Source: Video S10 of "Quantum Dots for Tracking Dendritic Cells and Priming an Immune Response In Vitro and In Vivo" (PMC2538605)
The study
The authors use quantum dots (QDs, fluorescent nanoparticles), plain or carrying the antigen ovalbumin, to image mouse dendritic cells (DCs) and to test T cell responses in culture and in lymph nodes.

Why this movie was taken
It is the no-antigen condition, paired with a movie using ovalbumin-conjugated QDs. BALB/c mice were injected under the skin with QDs without ovalbumin in complete Freund's adjuvant. Ovalbumin-specific DO11.10 T cells labelled with the blue dye CMAC were transferred 12 h later, and draining lymph nodes were removed 8 h after transfer and imaged by two-photon microscopy in warm, oxygenated medium. Blue: T cells. Red/pink: QDs, marking DCs that carry them. Two panels show the same field: left, the current image; right, apparently a running overlay of all frames so far (inferred from the frames). The printed clock runs from 00:00 to 35:24, apparently min:s. There are 115 frames, about 19 s apart if evenly spaced. No scale bar is visible.

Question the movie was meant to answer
How do the T cells and the QD-labelled cells move, and how are their positions related over time?

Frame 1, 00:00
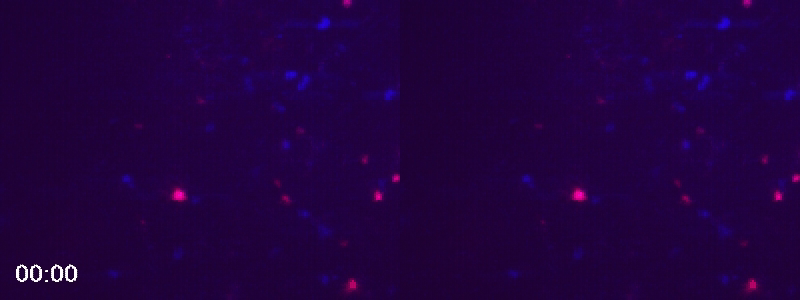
The draining lymph node brings rare antigen-specific T cells together with dendritic cells carrying material from the skin. Transferred DO11.10 T cells normally enter through high endothelial venules and crawl along the stromal network, brushing past many dendritic cells. Known from other work, a T cell that recognises its peptide on MHC slows or stops and holds on to the presenting cell; without that signal, contacts stay brief and the T cell moves on. Here the quantum dots carry no ovalbumin, so the dendritic cells should offer adjuvant-driven maturation but no cognate peptide, and the movie tests how T cells behave around them.

About 20 hours after injection, QD-bearing cells are already in the node as sparse, compact spots of very unequal brightness, reflecting differing QD load, depth or both. The QDs probably sit in endocytic compartments, so they mark cell bodies and leave any dendrites unseen; some carriers could be macrophages. CMAC-labelled T cells are scattered among them, several elongated as crawling lymphocytes are, others rounder. Most lie apart from QD signal, though a few, including faint ones beside the brightest QD cell, are close enough that contact is possible. One frame cannot show motility or whether any pairing lasts.

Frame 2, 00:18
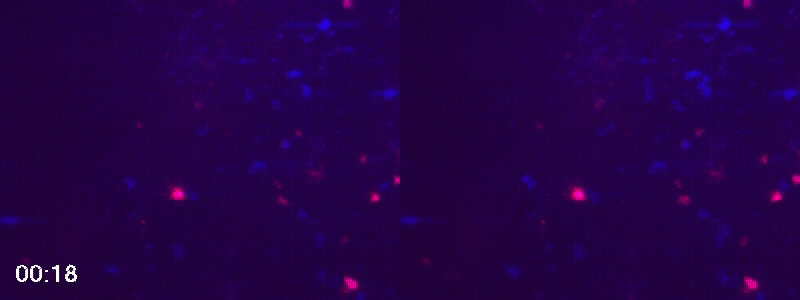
The T cells are already crawling, and at different rates. In the neighbouring pair, one cell slides away by roughly its own length while changing from a slanted rod to a blunter shape, and its partner lengthens but barely advances. This is the rapid reshaping of amoeboid lymphocyte migration, probably driven by actin flow. The T cell below them hardly moves despite lying close to, but not on, a QD spot, so slowness over 18 s is not evidence of antigen recognition. The faint T cell signal beside the brightest QD cell also remains.

The brightest QD cells shift only slightly, as expected of carriers that have settled in the node, although such shifts could be tissue drift. A T cell and a diffuse QD patch newly appear mid-field; cells entering from another depth, or a small focal change, could explain both. The overlay keeps the moving T cell's old and new positions, supporting a cumulative record.

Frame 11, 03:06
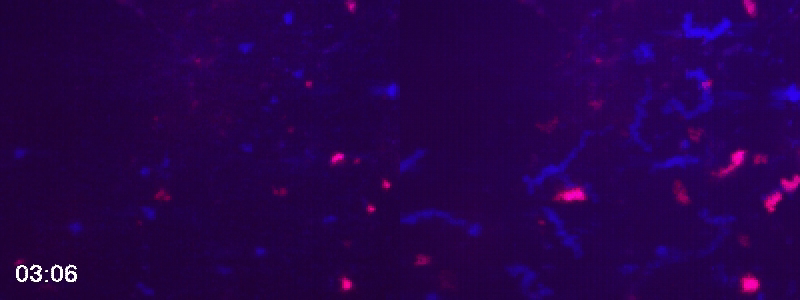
The T cells are now plainly searching, which fits rapid scanning without cognate peptide. Over about three minutes several crawl many body lengths along winding, uncoordinated paths; one enters from the field's edge, crosses about six cell diameters by 02:10 and then pauses, while a second T cell enters behind it, and the brightest veers sharply. Such turns and pauses are probably set by the stromal network and crowded neighbours. A few T cells, including one far from QD signal, barely move.

Two encounters stand out. T cell signal collects about a cell length from the first bright QD cell and lingers for roughly a minute, possibly two converging cells. Elsewhere a QD spot appears beside a slow T cell and stays close for over a minute, but the gap then widens, so any contact looks loose.

QD carriers also move, correcting my reading of them as settled: the mid-field cell travels obliquely, brightens and slows, while the first bright cell shifts the other way and dims, probably changing depth. Their opposed motions, with another QD cell nearly still, argue against simple drift.

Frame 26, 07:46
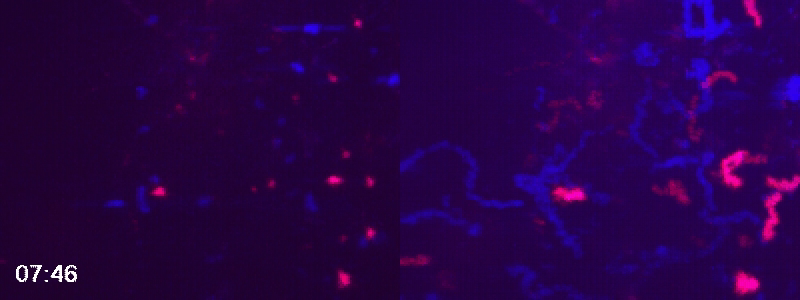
The T cells keep scanning, but some now linger near a QD carrier. The first T cell that entered at the field's edge turns back and fades by about 05:00. The second swings through a long arc, slows around its turn, then advances toward the first bright QD cell. There, two T cells draw together from about 04:39, and T cell signal stays within about a cell length for some three minutes, often elongated. A chemokine cue, adhesion or crowding could hold them without cognate peptide; T cell–T cell contact is another possibility. That QD cell re-brightens almost in place, so its dimming was temporary, probably a depth change.

Elsewhere encounters remain loose. One T cell crawls past the mid-field QD cell without stopping. In the upper pair the T cell barely moves while the QD carrier walks away, so separation is not always the T cell's doing. Lower down, T cell signal meets a migrating carrier by about 06:12 and partly overlaps it; at 07:46 T cells flank it on both sides. The brightest T cell slips over the field's edge, returns by 05:54 and has stopped by 06:31 with no QD carrier beside it, so arrest here needs no labelled partner.

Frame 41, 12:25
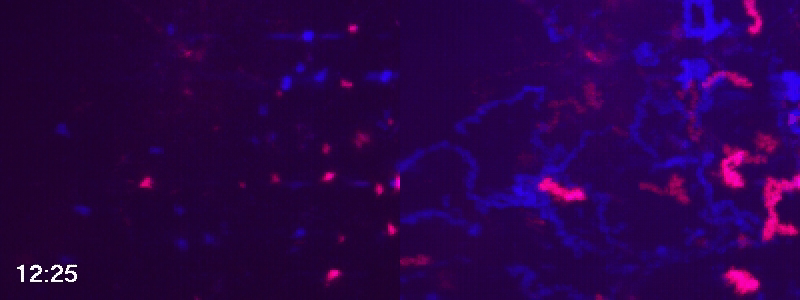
The longest T cell–QD carrier association so far has broken up, as expected when no cognate peptide holds the cells together. The T cells beside the first bright QD cell draw away on its far side: they are close until about 09:19, a few body lengths off by 10:52, and the one still visible is farther away by 12:25. The QD cell creeps the same way and then stops, so the faster T cells open the gap.

The lower T cell–carrier contact is already gone by 08:42; one of its T cells then crosses a small neighbouring carrier around 09:00–09:18. At the field's edge, a bright T cell overlaps a QD cell from about 10:33 to 11:11 and has left it by 12:25, through departure or a depth change, while a second T cell that arrived meanwhile still lies beside it.

A faint carrier moves up to a slow T cell, lies against it from about 10:15 to 11:29, and is still within about one and a half cell diameters at 12:25 while other T cells gather nearby, so retention is not excluded. Another T cell runs many body lengths, then pauses with no QD carrier nearby, showing that pausing alone does not signal recognition.

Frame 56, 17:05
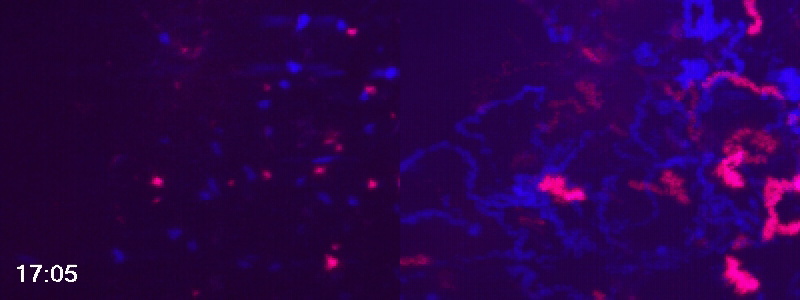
The T cells keep releasing and re-sampling carriers, so one loose pairing ends as new encounters begin. The slow T cell and its faint QD carrier separate from about 12:44: first the carrier, then the T cell moves off, and by 14:54 they are about three cell diameters apart. This weakens the retention I had left open. A second T cell comes against that carrier by 14:36 and stays for about two minutes before a narrow gap opens, as scanning without cognate peptide would allow.

Another T cell advances, pauses around 14:54–15:32, then crawls up to a nearly stationary QD cell in the upper part of the field. Nearby, a migrating carrier stalls and briefly stretches by 15:32, before a T cell appears against it by 16:46–17:05, so that T cell did not cause the stop. Both encounters are too recent to judge.

A T cell leaves a wide looping path, while the first bright QD cell barely shifts. The bright carriers at the field's edge disappear, through exit or a depth change.

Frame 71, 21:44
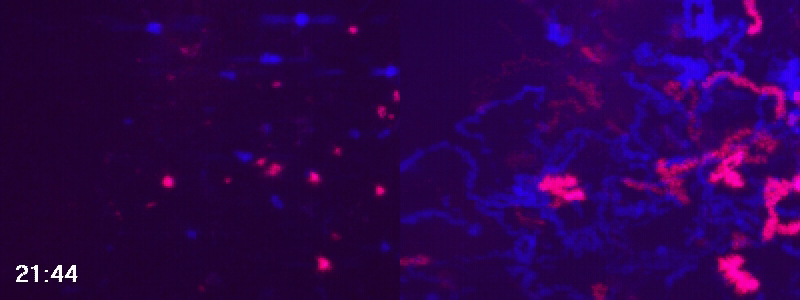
The T cells keep scanning, and the encounters I had left open now look brief. The T cells beside the upper QD cell and the migrating carrier are no longer against them by 18:01; the carrier walks on alone. Two T cells then crawl toward a small QD cell. One overlaps it at 19:15, but both lie clear by 21:07. Another touches a bright carrier at 18:38 and is gone by 20:11. Contacts of a minute or two fit adhesion without a cognate stop signal, although cells leaving the focal volume could shorten them.

One pairing has not ended: a slow T cell and a bright carrier draw together from about 19:52, touch by 20:48 and partly overlap by 21:25. At 21:44 only faint T cell signal remains at the carrier's margin, so the T cell is probably still there, largely hidden behind or above it.

A diffuse carrier migrates obliquely, fastest after 20:11, and ends beside another carrier, perhaps sharing a stromal route or chemokine cue. Fewer T cells remain visible lower down, through exit or a depth shift.

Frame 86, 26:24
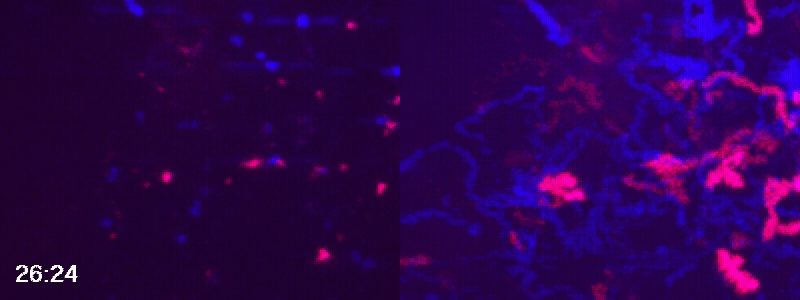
Some T cells now stay beside QD carriers for several minutes. One crawls up to a pair of closely spaced carriers by 22:22 and stays within touching distance until about 25:28. The QD signal then separates: one part stretches away, while the T cell slides across and remains beside the other. The slow T cell and bright carrier also stay together, now for more than five minutes. T cell signal reappears against the carrier by 22:22, shifts around it, is hidden around 25:09–25:28 and overlaps it at 26:24, after the carrier has dimmed, probably by changing depth.

In other two-photon studies, contacts without antigen last a few minutes on average [PMC3499258], so adhesion, chemokine cues or shared stromal paths could explain these without cognate peptide. A third contact, at the field's edge, forms by about 24:50 and is only beginning to loosen.

Elsewhere, T cells string out beside a slow T cell with no QD carrier among them, so clustering need not involve a labelled carrier. Another T cell crawls steadily out toward the field's edge.

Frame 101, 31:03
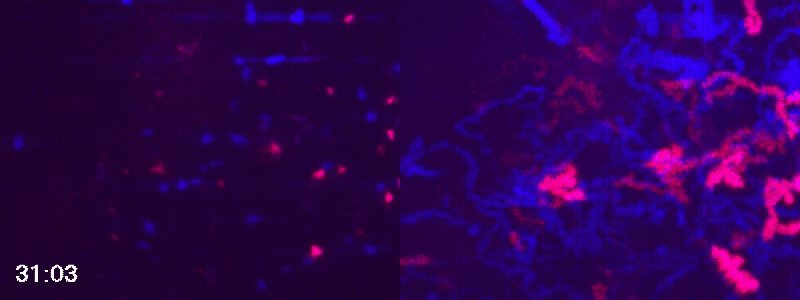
One of the longer pairings comes apart while the other holds, so contact time varies widely without cognate peptide. The T cell that had stayed with the small carrier of the divided pair is off it by 27:20. It lingers about a cell length from the larger carrier until about 28:34, and is no longer beside either by 29:30. The two QD bodies have closed up by then, so they may be neighbouring cells, or parts of one flexible cell. The T cell at the field's edge has also left its carrier by 27:01.

The slow T cell, in contrast, keeps its place. As its bright carrier dims it shows more clearly, by 28:34 it touches a small carrier as well, and it remains between the two at 31:03 after the first re-brightens. It has been at a carrier for about ten minutes, perhaps held by adhesion, chemokine or a crowded stromal niche; overlap in depth could add to the apparent contact.

Lower down, several slow T cells rearrange into a row between two carriers, touching neither. Bright T cells also remain clustered in the upper field without an adjacent QD carrier. Local stromal or chemokine cues, or unlabelled dendritic cells, could hold both groups. Meanwhile a T cell reaches the field's edge, slows and turns back, as searching cells do.

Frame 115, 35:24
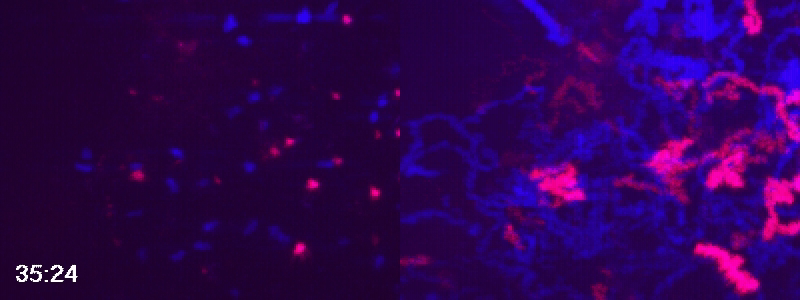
The T cells end the movie still sampling carriers, mostly by passing contact, but one pairing lasts. The slow T cell between the bright and the small carrier loses the bright one, which moves off from about 32:18, yet stays against the small one through 35:24. Counting from its first touch at 20:48, it has been beside at least one carrier for over fourteen minutes with no visible end. That is long for contact without cognate peptide; adhesion, chemokine or crowding could hold it, and depth overlap remains possible.

A second T cell shows the commoner pattern: it reaches the mid-field carrier by 32:37, crosses it around 33:14, and is clear of it by 34:47. The QD signal meanwhile resolves into two separating bodies, favouring neighbouring cells over one flexible cell there.

The T cell that turned back crawls inward and meets a slow T cell, with no QD carrier between them. Lower down, the row loosens. The brightest lower carrier creeps steadily, far slower than the active T cells. Whether antigen prolongs contact requires the paired ovalbumin movie.

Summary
In a lymph node, T cells search by crawling among dendritic cells and normally stop for long only when they recognise peptide on MHC. Here the QD carriers bear no ovalbumin, and the DO11.10 T cells mostly keep searching. By 03:06 several have crawled many body lengths along winding paths, while others barely move. Between 04:39 and about 09:19, T cells gather near a bright carrier, then draw away by 12:25. From 12:25 to 21:07, most visible contacts last a minute or two. Longer ones follow: one T cell stays with a pair of carriers from 22:22 until after 25:28 and is off by 27:20. Another touches a bright carrier by 20:48 and stays against it, then against a small neighbouring carrier, to the end, over fourteen minutes. The carriers are mixed: some creep within a small area, while others walk long paths. By 35:24 the accumulated T cell tracks form a broad mesh, whereas most QD tracks stay compact patches. Adhesion, chemokines and stromal routes could explain the lingering without cognate peptide.

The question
The T cells move about twice as fast as the QD carriers, typically a little over one cell diameter per minute, turning and pausing with no obvious shared direction (03:06, 17:05). Their positions relative to carriers are mostly transient: they approach, touch or pass, then separate, as in the crossing near 33:14 that is over by 34:47. About 8% of T cell positions lie within roughly one cell diameter of a carrier, against about 9% when T cell and carrier positions from different times are compared, so the two share territory without detectable attraction. A minority still stay close for minutes (22:22–25:28, 20:48–35:24), so contact without ovalbumin is not always brief. In the paired ovalbumin movie, measured the same way, T cells move about half as fast and lie near carriers more often than such mismatched times predict (about 22% against 15%). This fits antigen-dependent arrest, but rests on one field each. Depth changes, T cells hidden by bright carriers, unseen dendrites and unlabelled dendritic cells limit these contact measures.

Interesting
First, QD carriers differ in motility: one leaves a long arcing track by 17:05 while others stay in small patches. This could reflect recent arrivals versus settled dendritic cells, or macrophages among the carriers. I am fairly sure of the difference, unsure of its cause. CD11c and macrophage markers with three-dimensional tracking would test it.

Second, some T cells stop or group with no QD carrier beside them. The brightest one stays within about a cell diameter from 06:31 to the end, and groups linger around 26:24 and 31:03. Unlabelled dendritic cells or local chemokine could hold them; the lone stationary cell could also be unhealthy. Confidence is high that they stay, low on why. CD11c-reporter mice, stromal labelling, a viability dye and CCR7-deficient T cells could separate these.

Third, one corner of the field stays nearly free of both T cells and carriers through 35:24. It might be a B cell follicle or other excluded region, or simply tissue outside the focal volume; the diffuse background is also weakest on that side, which leaves the second open. Confidence in a biological boundary is low. Staining the same node for B cells, stroma and vessels would test it.

